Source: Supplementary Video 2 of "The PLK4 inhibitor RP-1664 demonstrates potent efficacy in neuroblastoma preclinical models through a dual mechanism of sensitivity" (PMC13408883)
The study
The authors test RP-1664, a drug that inhibits PLK4, a kinase that controls centriole duplication, on human neuroblastoma cells, other cell lines and mouse tumour models, and ask how the cells respond to different doses.

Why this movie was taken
It is the drug-treated movie of a pair of CHP134 human neuroblastoma cell movies; Video 1 is the untreated partner. The dose is given in the text as 50 nM RP-1664, added 24 h before imaging and kept on throughout. Live dyes: microtubules in yellow (SPY555-Tubulin), DNA in red (SPY650-DNA). Centrosomes are not labelled directly. Single field, one panel; automated confocal microscope, 40x water objective, 37 °C. The methods give one image every 4-5 min for about 6 h; the file has 33 frames, so it may cover only part of that, and the exact interval is unsure. No clock or scale bar is visible in the frames supplied.

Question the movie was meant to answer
How do CHP134 cells go through mitosis in the presence of a low dose of RP-1664, as seen from their microtubules and DNA?

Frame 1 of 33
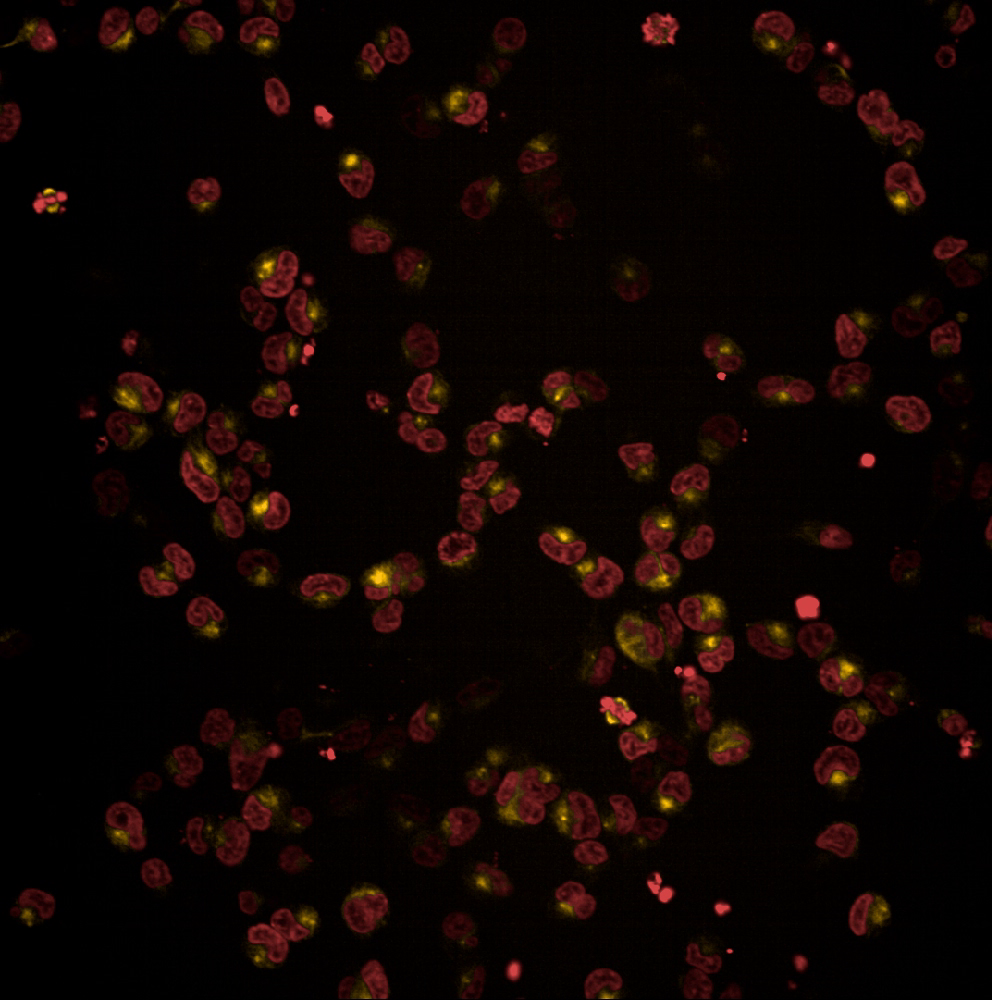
These human neuroblastoma cells are mostly in interphase, with a few in mitosis 24 h into the drug. Normally, PLK4 licenses each centriole to duplicate once per cycle, so a cell enters mitosis with two centrosomes that organise a bipolar spindle, align chromosomes on one plate and divide them equally. PLK4 also promotes its own destruction. In other cells, strong inhibition by a different PLK4 inhibitor depletes centrosomes, whereas a lower dose builds extra ones, probably because still-active PLK4 accumulates [PMC9236612]. The movie asks what spindles form at 50 nM; centrosomes are unlabelled, so their number must be inferred from microtubule foci.

In most cells, SPY555-Tubulin is densest beside the nucleus, often in a dent, marking the probable microtubule-organising centre. SPY650-DNA shows decondensed chromatin there, but compact chromosomes in a few mitotic cells. The mitotic cell in the close-up holds its chromosomes as a thick bar between two tubulin foci, as in a bipolar metaphase. One cell near the left edge also has two foci on opposite sides of its chromosomes, but the chromosome mass is lumpy, so alignment is uncertain. In mid-field, a cell with clumped chromatin under its nuclear outline is in prophase, and two adjacent condensed DNA masses are probably new daughters. Near the top, a cell has a rosette of condensed chromosomes without a clear spindle, probably prometaphase. Small, dense, tubulin-poor DNA bodies are probably dying cells. One frame cannot show division outcomes.

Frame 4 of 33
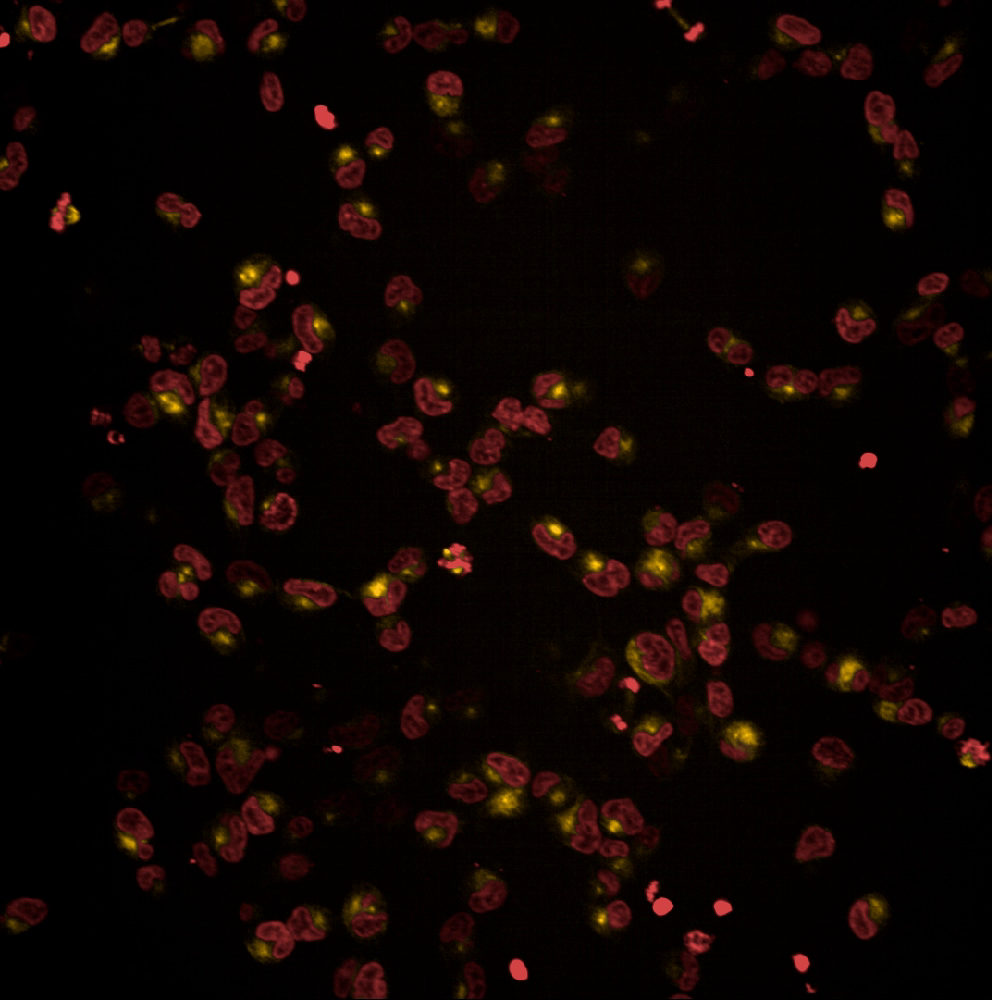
Cells are both entering and leaving mitosis, so 50 nM RP-1664 blocks neither step outright. The clearest entry is in mid-field: the prophase cell of frame 1 lost its smooth nuclear outline, drew its chromosomes around one central tubulin focus and now has clumped chromosomes interrupted by several foci. This suggests that a multipolar spindle formed soon after nuclear envelope breakdown, probably because extra centrosomes each nucleate microtubules, although acentriolar poles would look similar. A cell left of it has entered prophase, its chromatin now in threads and its large perinuclear tubulin mass dispersed.

The rosette near the top has divided, leaving two compact DNA masses joined by a microtubule bridge; it was therefore likely nearer metaphase, seen along the spindle axis, than early prometaphase. The mitotic cell lower right of centre, whose bar of chromosomes lay between two tubulin foci, has also passed through anaphase to two DNA masses joined by a midzone, a two-way division in this plane. The left-edge cell has not separated its chromosomes; they lie in an irregular bar, with its two opposite tubulin foci coming in and out of view as the spindle turns.

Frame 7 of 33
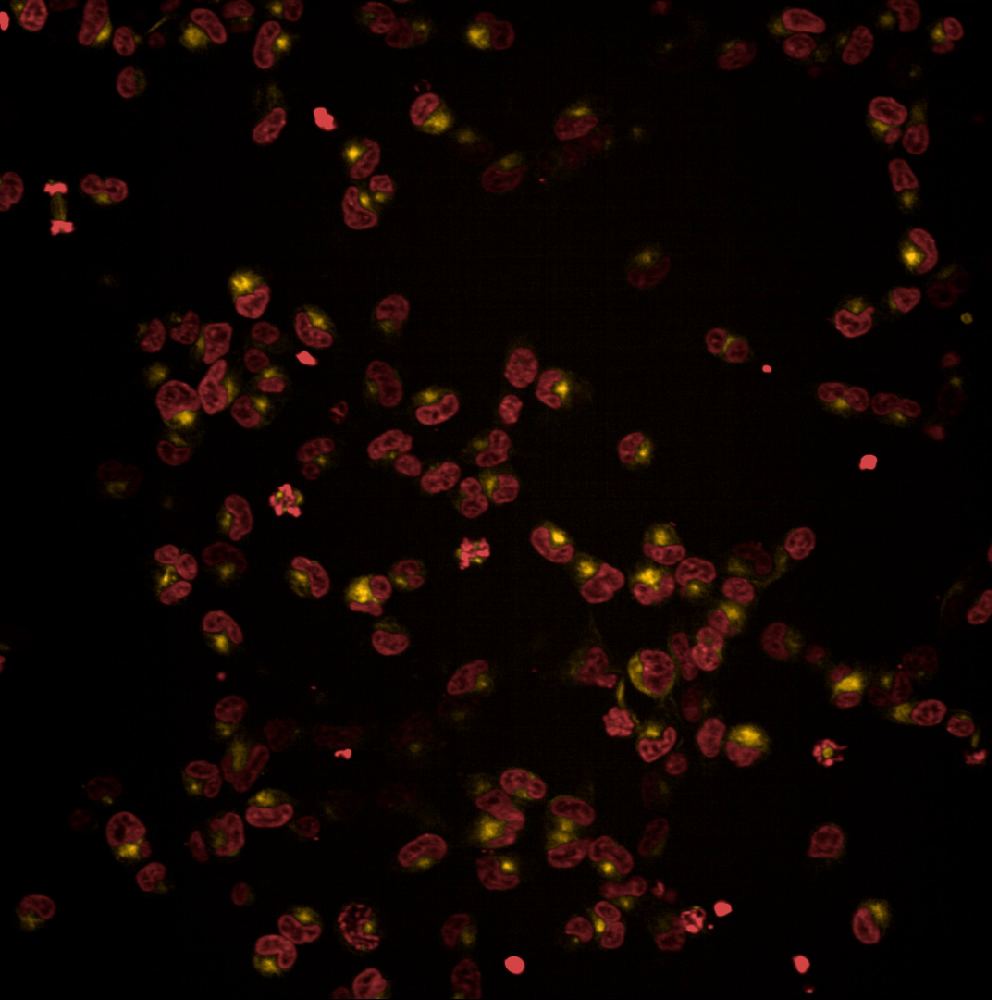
The left-edge cell has satisfied or overcome its spindle checkpoint and divided in two: its irregular plate opened into two sets still linked along their sides, with tubulin at the two outer ends, and one frame later these became two compact chromosome sets with midzone microtubules between them. This cell kept two opposite tubulin foci beforehand, so it looks like a bipolar division despite its lumpy plate.

The prophase cell has passed nuclear envelope breakdown, freeing its chromosomes, which now sit in clumps around several tubulin foci, again suggesting a multipolar spindle. Its mid-field neighbour briefly gathered its chromosomes toward a plate, with tubulin on one side, but they now form a branched figure. That fits either competing poles or the start of anaphase.

Entry also continues: a cell at the lower right now has chromosomes ringing a central tubulin focus, and one near the bottom is in prophase. Lower right of centre, a lobed daughter mass is decondensing beside the microtubule bundle that still joins it to its sister.

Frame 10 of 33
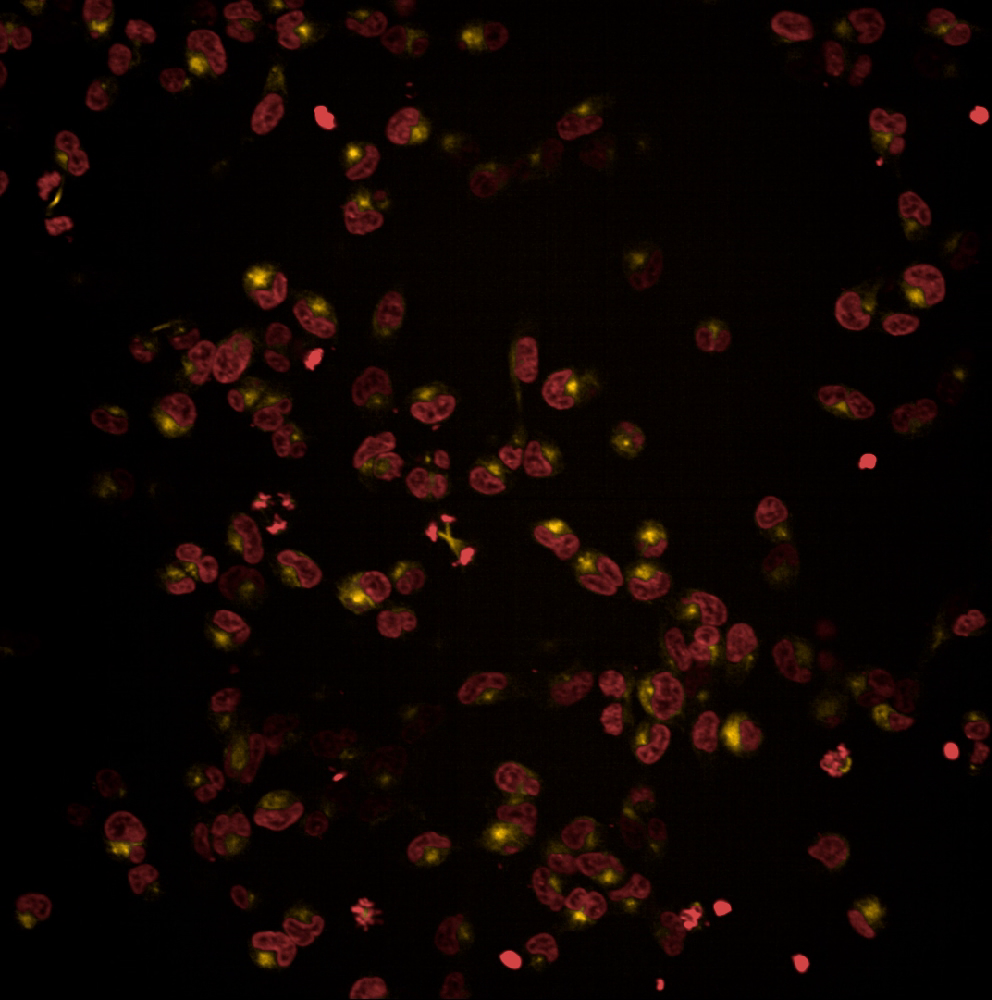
Two cells have now entered anaphase along more than one axis, the clearest evidence so far that extra poles can persist through division at this dose. The mid-field cell held its chromosomes among several tubulin foci, then pulled them apart; three unequal DNA masses are now joined by a Y-shaped microtubule bundle, probably midzone microtubules between each pair of sets. The branched figure in frame 7 was therefore competing poles before anaphase, not anaphase itself. The former prophase cell followed, splitting its chromosomes into about three clusters. Evidently the checkpoint can be satisfied on a multipolar spindle, since it senses kinetochore attachment rather than pole number. The daughters are probably aneuploid, although cytokinesis could still rejoin some sets.

The left-edge cell instead compacted its midzone into a narrow bridge while both daughters began decondensing, so outcomes differ between cells. The bottom cell passed from prophase to a rosette around a central tubulin focus, and the lower-right cell gathered its ring into an irregular mass. Neither has separated its chromosomes; a rosette may be unaligned chromosomes or a plate seen along the spindle axis.

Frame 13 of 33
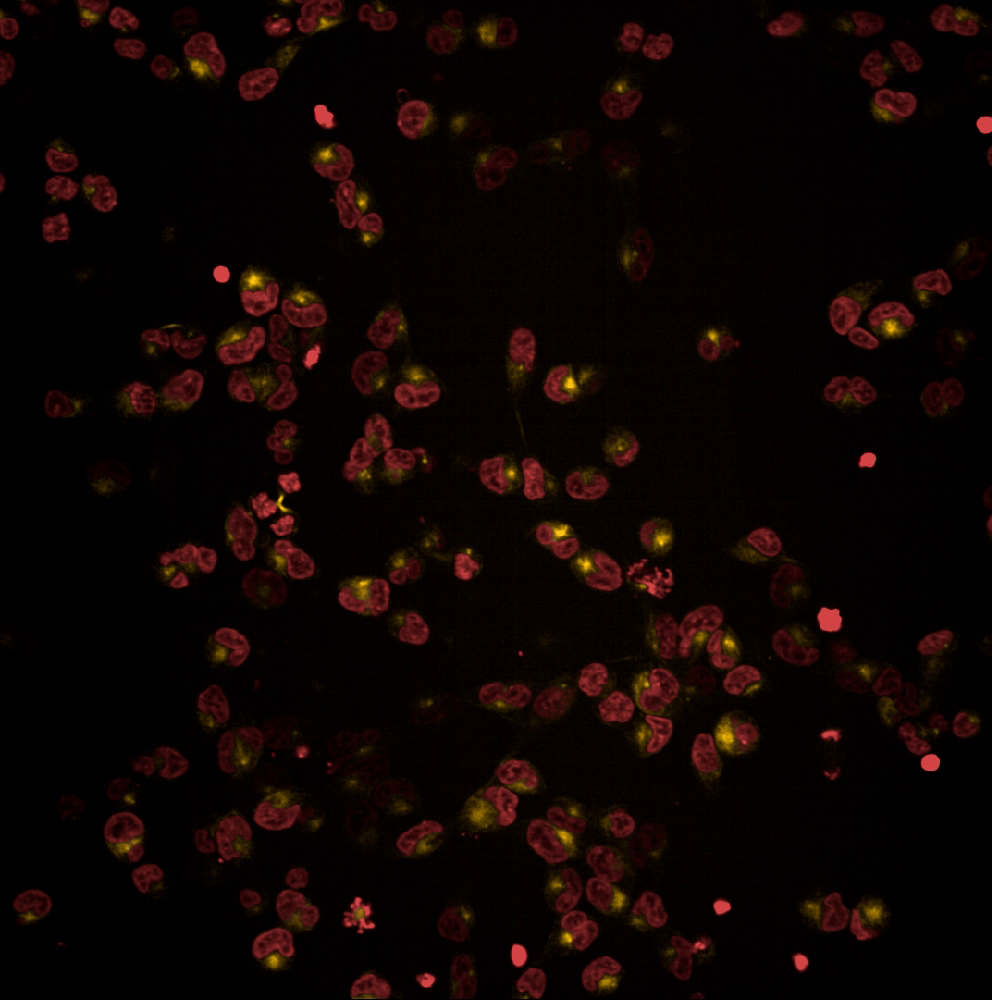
The two multipolar cells are now leaving mitosis, so three-way chromosome separation is running on into mitotic exit. In the former prophase cell, a Y-shaped microtubule array has compacted between three DNA masses, supporting three spindle poles. Probably the midzones between each pair of sets have been squeezed together by furrows, but without a membrane marker completed cytokinesis cannot be judged. In the other, one daughter mass is rounding up in focus while its partners have faded, probably out of plane.

The lower-right cell took a different course: its ringed chromosomes gathered into a narrow plate with tubulin on both sides, then split into two compact sets. This looks bipolar, though whether the sets are equal is uncertain. The bottom cell still holds its chromosomes in a rosette around tubulin, so it is slower, or its plate is being seen end-on. Entry continues: right of centre, a cell went from perinuclear tubulin array through thread-like chromatin to scattered chromosomes. The left-edge daughters have largely decondensed and their bridge is no longer visible.

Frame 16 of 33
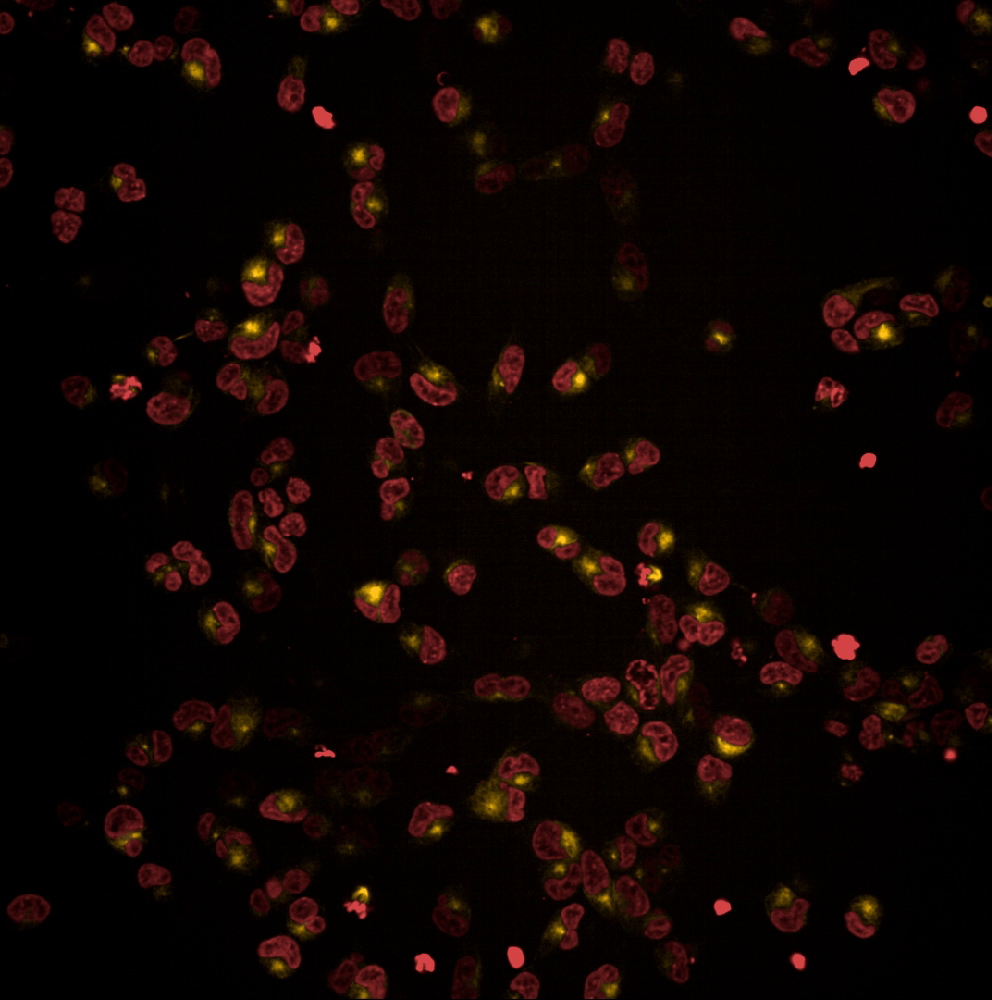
The former prophase cell has completed nuclear exit from its three-way mitosis: its three DNA masses rounded and decondensed into three separate small nuclei while the Y-shaped microtubule bundle shrank and vanished. Multipolar anaphase at this dose can therefore end in several nuclei, each probably with an unequal chromosome share. Whether they sit in three cells or one is unknown. Just below and to the left, a cluster of small nuclei or lobes around shared tubulin could reflect an earlier abnormal division.

A cell at the far left has lost its nuclear outline and now holds clumped chromosomes beside tubulin foci. Another, lower right of centre, is in prophase. A cell at the right is different: its two-lobed nucleus has shrunk and brightened, its chromatin thickening around the rim of each lobe without forming separate chromosomes, while its tubulin array dwindled. This looks more like a dying cell than mitosis.

The cell right of centre gathered its scattered chromosomes beside a dense tubulin mass, leaving small DNA pieces outside, probably unaligned chromosomes. The bottom cell's rosette turned into a short bar with tubulin on both sides in frame 15, as in a bipolar metaphase seen from the side; it is now a clump with tubulin on one side, without visible separation.

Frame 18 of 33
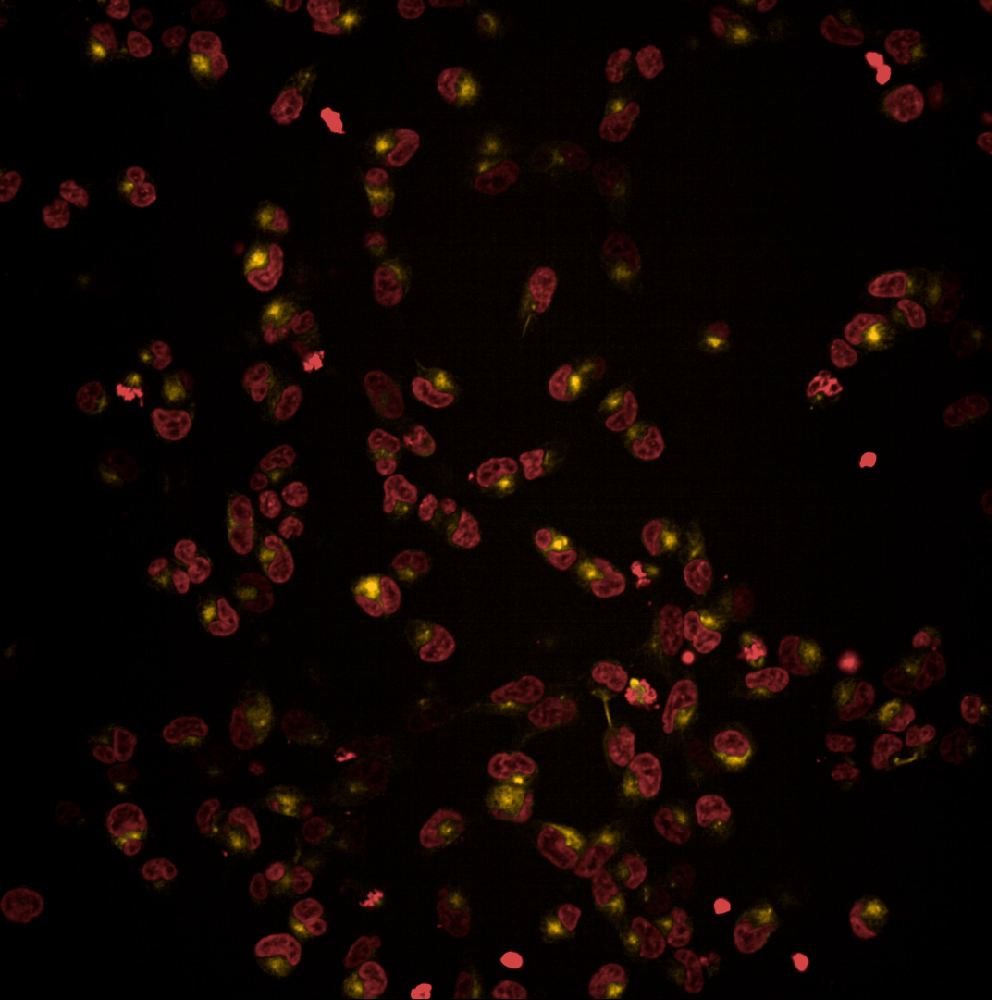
Another cell has built a spindle with several apparent poles, while most earlier entrants show no clear anaphase. The prophase cell lower right of centre lost its nuclear outline within one frame, scattering its chromosomes among tubulin foci. Its chromosomes then drew into a rosette around a dense tubulin core, probably as they attached to microtubules and poles moved together. To its upper right, another cell holds its chromosomes as a plate, with tubulin foci on opposite faces, a bipolar metaphase.

The far-left cell has gathered its chromosomes from a rosette into an irregular band with tubulin mainly on one side. The right-of-centre cell also has not clearly separated its chromosomes. The bottom cell's in-focus mass has shrunk and a faint second DNA patch lies apart from it, so an anaphase partly out of plane is possible. The right-hand cell is still shrinking into dense, rimmed fragments, which supports cell death.

In mid-field, two small nuclei have come into view beside a larger one, possibly the faded partners from the earlier three-way division. If so, its products differ in size. The former prophase cell's three nuclei remain separate. Beside the new prometaphase cell, the two daughters of the cell that divided at frames 2-3 have moved apart along a straight microtubule bundle, so this is most likely their intercellular bridge, about an hour after anaphase and not yet severed.

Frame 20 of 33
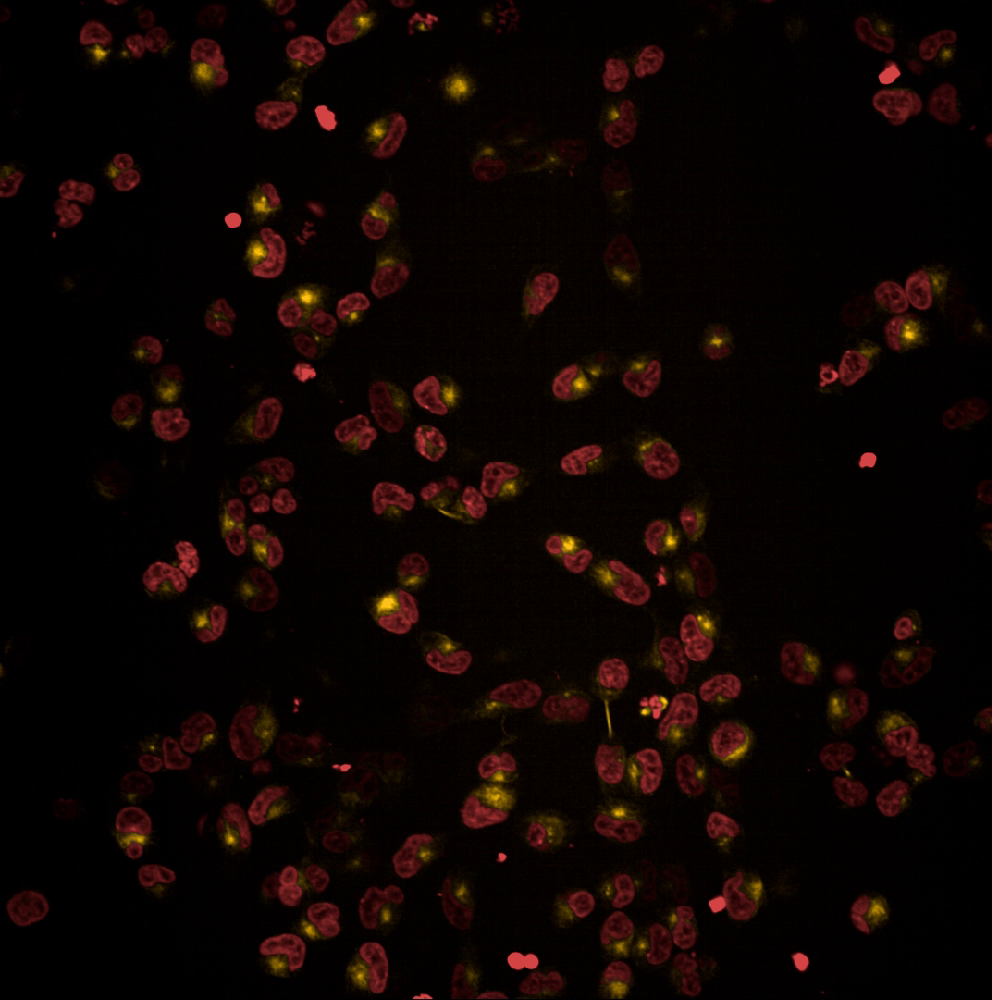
The mitotic cell lower right of centre has opened its spindle back out. Its chromosomes went from a rosette around dense tubulin to a ragged mass with little tubulin in plane, and now form compact clusters separated by at least three tubulin foci. The rosette was therefore not stable clustering into two poles; probably several poles lay above one another or had come together only briefly. The chromosome clusters could be an early multipolar anaphase or arms of a metaphase plate stretched between poles.

The far-left and bottom mitotic figures are no longer in plane, nor is the bipolar plate to the upper right, so their outcomes are unknown. The shrinking nucleus at the right is now a small, rimmed remnant, in keeping with a dying cell.

In mid-field, a curved microtubule bundle now lies beside the small nuclei, probably a lingering midzone, supporting their origin in one abnormal division. The three small nuclei nearby remain separate. The two sister cells have drawn further apart but still share their straight bundle, which has thinned and lengthened, consistent with slow abscission as the daughters migrate.

